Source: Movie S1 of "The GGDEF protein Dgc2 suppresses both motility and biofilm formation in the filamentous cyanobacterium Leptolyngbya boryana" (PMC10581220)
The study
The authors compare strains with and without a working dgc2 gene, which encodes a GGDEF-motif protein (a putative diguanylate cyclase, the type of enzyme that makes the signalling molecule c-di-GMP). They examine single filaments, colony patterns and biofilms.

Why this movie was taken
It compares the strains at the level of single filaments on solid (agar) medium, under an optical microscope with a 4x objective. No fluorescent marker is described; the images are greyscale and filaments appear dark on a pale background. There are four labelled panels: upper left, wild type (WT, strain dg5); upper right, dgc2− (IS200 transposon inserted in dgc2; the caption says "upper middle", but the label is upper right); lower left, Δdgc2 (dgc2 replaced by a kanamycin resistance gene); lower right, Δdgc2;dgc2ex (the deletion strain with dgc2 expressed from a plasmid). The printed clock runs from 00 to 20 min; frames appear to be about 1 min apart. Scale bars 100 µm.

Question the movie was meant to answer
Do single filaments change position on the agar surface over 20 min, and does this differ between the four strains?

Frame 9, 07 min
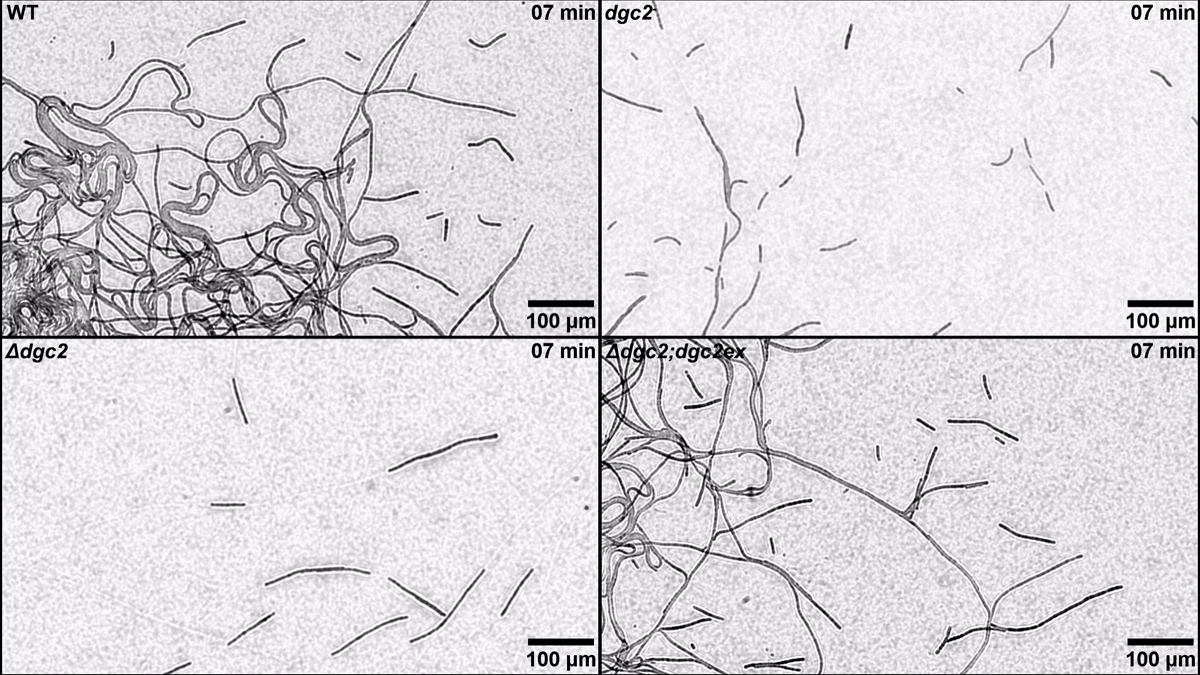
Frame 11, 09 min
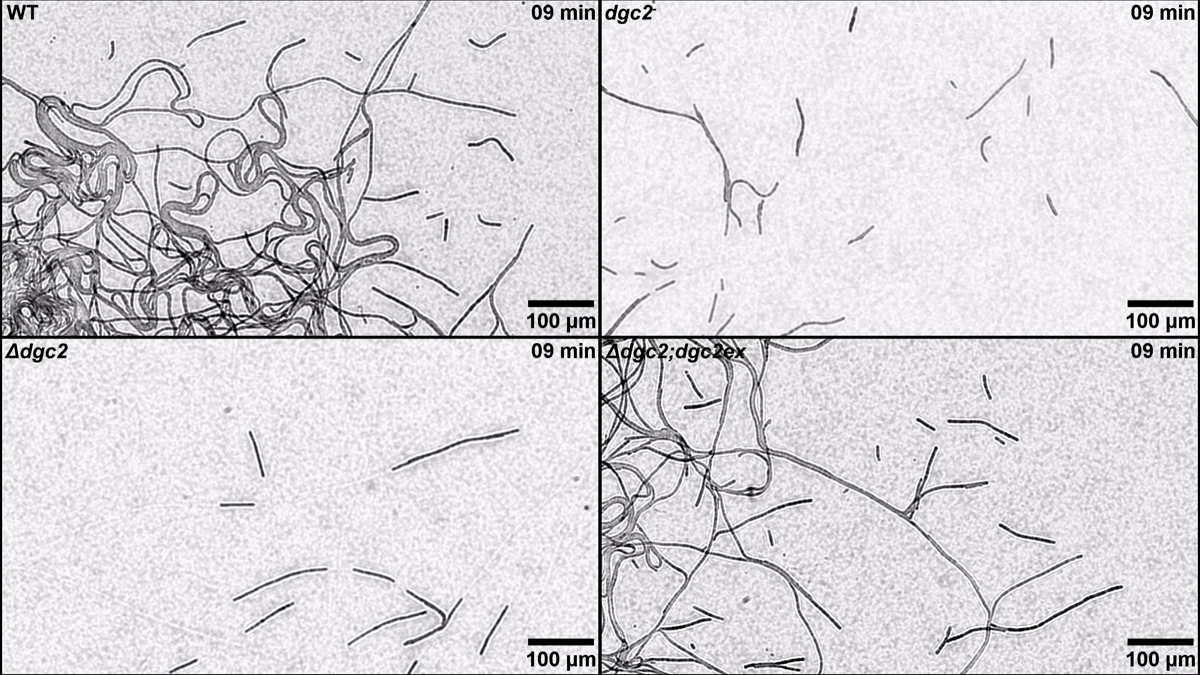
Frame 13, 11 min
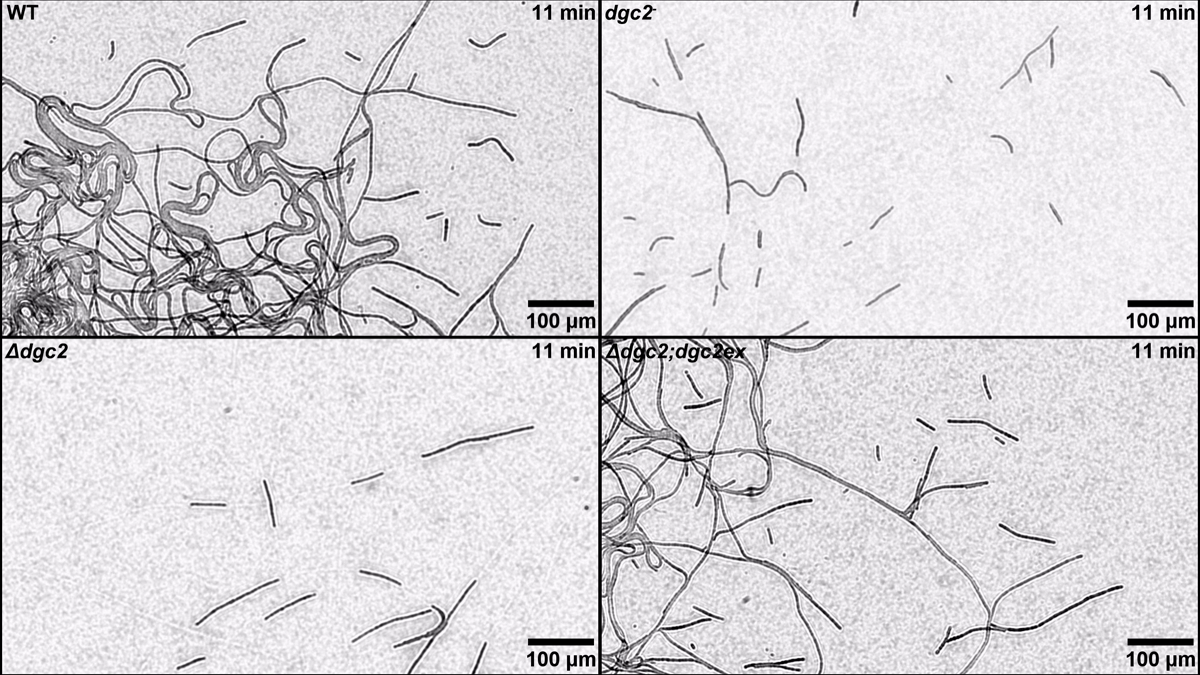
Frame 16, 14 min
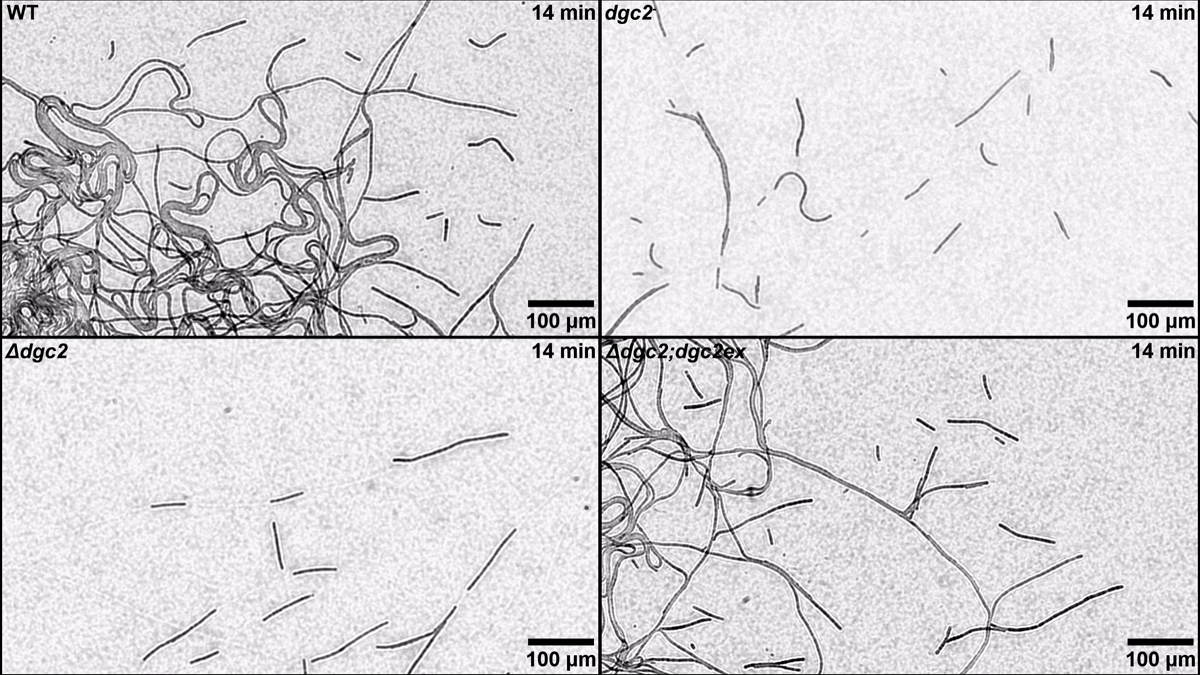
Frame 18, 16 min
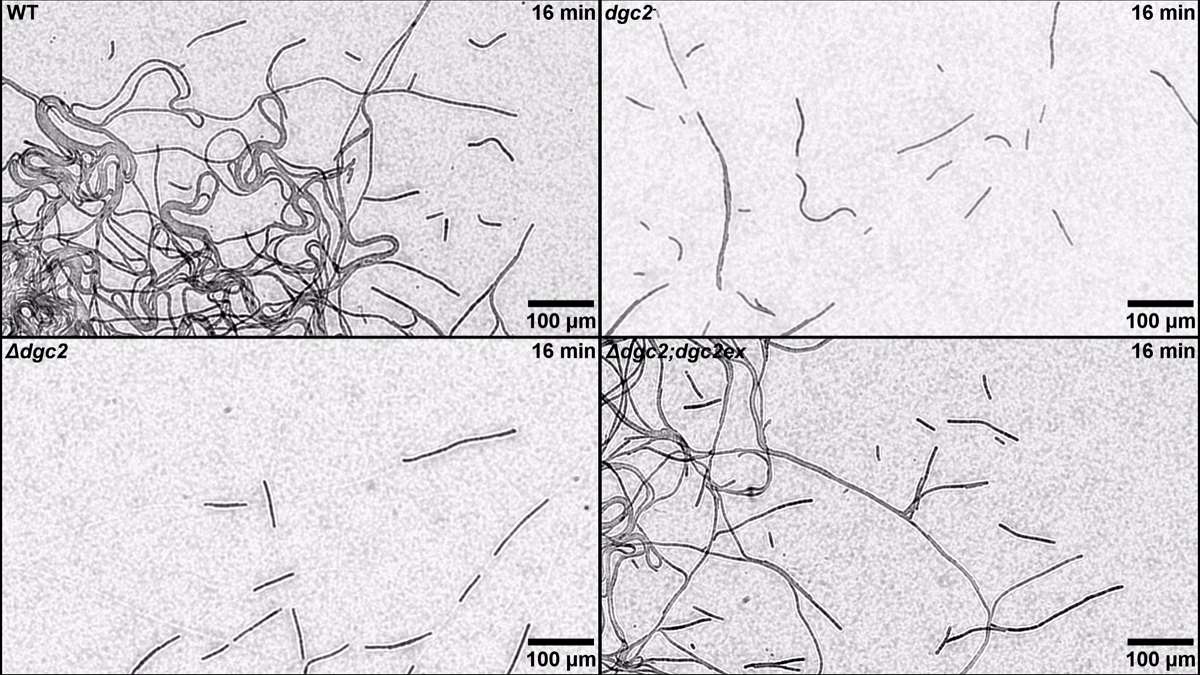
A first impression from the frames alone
A faint line lasts more than ten minutes and is used by several filaments in both directions. Seen: a faint line appears behind the long filament as it advances, the short former partner later runs along it the other way, and after the head-on meeting the isolated filament heads back along it. The long filament's tip also bends off the line near 14 min, so the line does not trap filaments. Established: gliding cyanobacteria commonly leave polysaccharide slime. Inference: trails may act as shared tracks that bias direction, giving collective routes without lasting cohesion. A groove in the agar is the main alternative.

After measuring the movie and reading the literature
Gliding bacterial filaments share narrow, bent tracks both ways
In one movie of a cyanobacterium mutant, three gliding filaments ran along the same thin bent line on agar, in both directions, and slid past each other in both meetings seen on it; trail following is already described in a related cyanobacterium.

Three filaments lacking dgc2 keep to one narrow bent route on agar. What could not be tested comes first: nothing here stains, removes or predates the line, and no count of joins against crossings was made over many encounters. The vertical filament crossed the route three times and never joined it.

What is seen is a thin bright line on part of the route that does not fade between 6 and 20 min. The long filament withdraws along it, the short filament comes off the long one and runs the other way, and the isolated filament shuttles on its far end. In 3 of 3 filaments the centre lines coincide to about 0.2 px, or 0.3 µm. The route bends, a straight course would miss it by up to 27 µm, and filaments from opposite ends take the same bends.

Two details of the first reading change. First, the line was not clearly made during filming. The long filament already lay on it at the start; farther left the contrast was +3.9 before the isolated filament's first visit and +3.3 after. Passage added brightness only on newly visited ground (+1.28, null sd 0.16). In one followed stretch no line was detectable at all. Second, the isolated filament does not turn back at the head-on meeting: the two lie side by side at 16 min and part with unchanged speeds. The short filament had already slid along the whole long one. So 2 of 2 meetings on the track end in passing, at 1 min sampling.

The route does not trap: the long filament's tip leaves and returns. A second pair also shares a line, its meeting unfinished. Across the panel 64% of newly entered pixels lay on earlier paths against 4% for shifted positions, self-retracing included. None of three other movies opened shows two-way sharing.

The best explanation is a lasting trail of slime, groove or both, which guides without setting direction. Ink and lectin show that this strain lays slime, but not in this field, and cause is untested.

The idea is known. The same group's Pseudanabaena paper describes filaments following trails, by groove or slime; Fluctiforma and Lyngbya use tracks or their own traces. The source paper cites trail following and says comets use existing passages; single-filament sharing was not found in the passages read, and its main figures could not be displayed. What is left as new is one measured two-way case in Leptolyngbya, with passing.

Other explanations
1. Groove without slime, or groove plus slime: not separable; a groove part is about 50% likely. For: pale lines persist for hours in S2B. Against pure groove: ink-binding trails in S8.
2. Pre-existing scratch not made by filaments: about 10%. For: contrast at x=200-265 unchanged or slightly lower after passage. Against: gain on newly visited ground.
3. Coincidence of straight gliding: under 3%. Against: bends followed from both ends, up to 17.5 px from extrapolation.
4. Steering by touch between filaments, not by a trail: about 7%. For: the short filament slid along the long one, and the isolated and short filaments touched before each took the other's stretch. Against: the short filament followed bare track for about 100 px before that meeting.
5. Compression ghost or filter halo as the line: about 10% for the small gain on new ground, under 5% for the main line. Path coincidence does not depend on the line.

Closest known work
Nearest: PMC8365994 (passages read), Pseudanabaena NIES-4403: filaments leave a trail others may follow, as if guided (Fig 5b, Movie S10), by groove or EPS. Same phenomenon, same rival. Left as new: the genus, measured two-way use of one track, and passing side by side (there, colliding filaments mostly align into bundles without crossing paths; two-way passing not found in the passages read).
PMC12286601 (passages read), Fluctiforma: filaments confined to visible tracks on agar, about 70% of reversals near track ends. Differs: lone filaments.
PMC12956854 (passages read), Lyngbya: backtracks its own slime trace and can escape it.
PMC4284469 (passages read), Phormidium: a sheath guides repeated movement.
PMC4881031, PMC4880591 (search openings only): Myxococcus stigmergy and trail traffic; not opened.

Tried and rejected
Masked mean images did not show the line clearly over the fixed texture. The whole-panel before/after test gave a small gain on paths in Δdgc2 (+1.3 core, about -1 beside it), but in the dgc2− panel it gave -11, because the threshold missed faint filaments; not used as evidence, so deposition has no working strain comparison. x=80-130 showed no line (z -0.1), but x=100-136 gave +3.8 before and +3.7 after; unresolved. Bounce at the head-on meeting rejected in favour of passing. Movie S8 as proof of following rejected. No further run was made for this revision because the call limit was nearly reached.

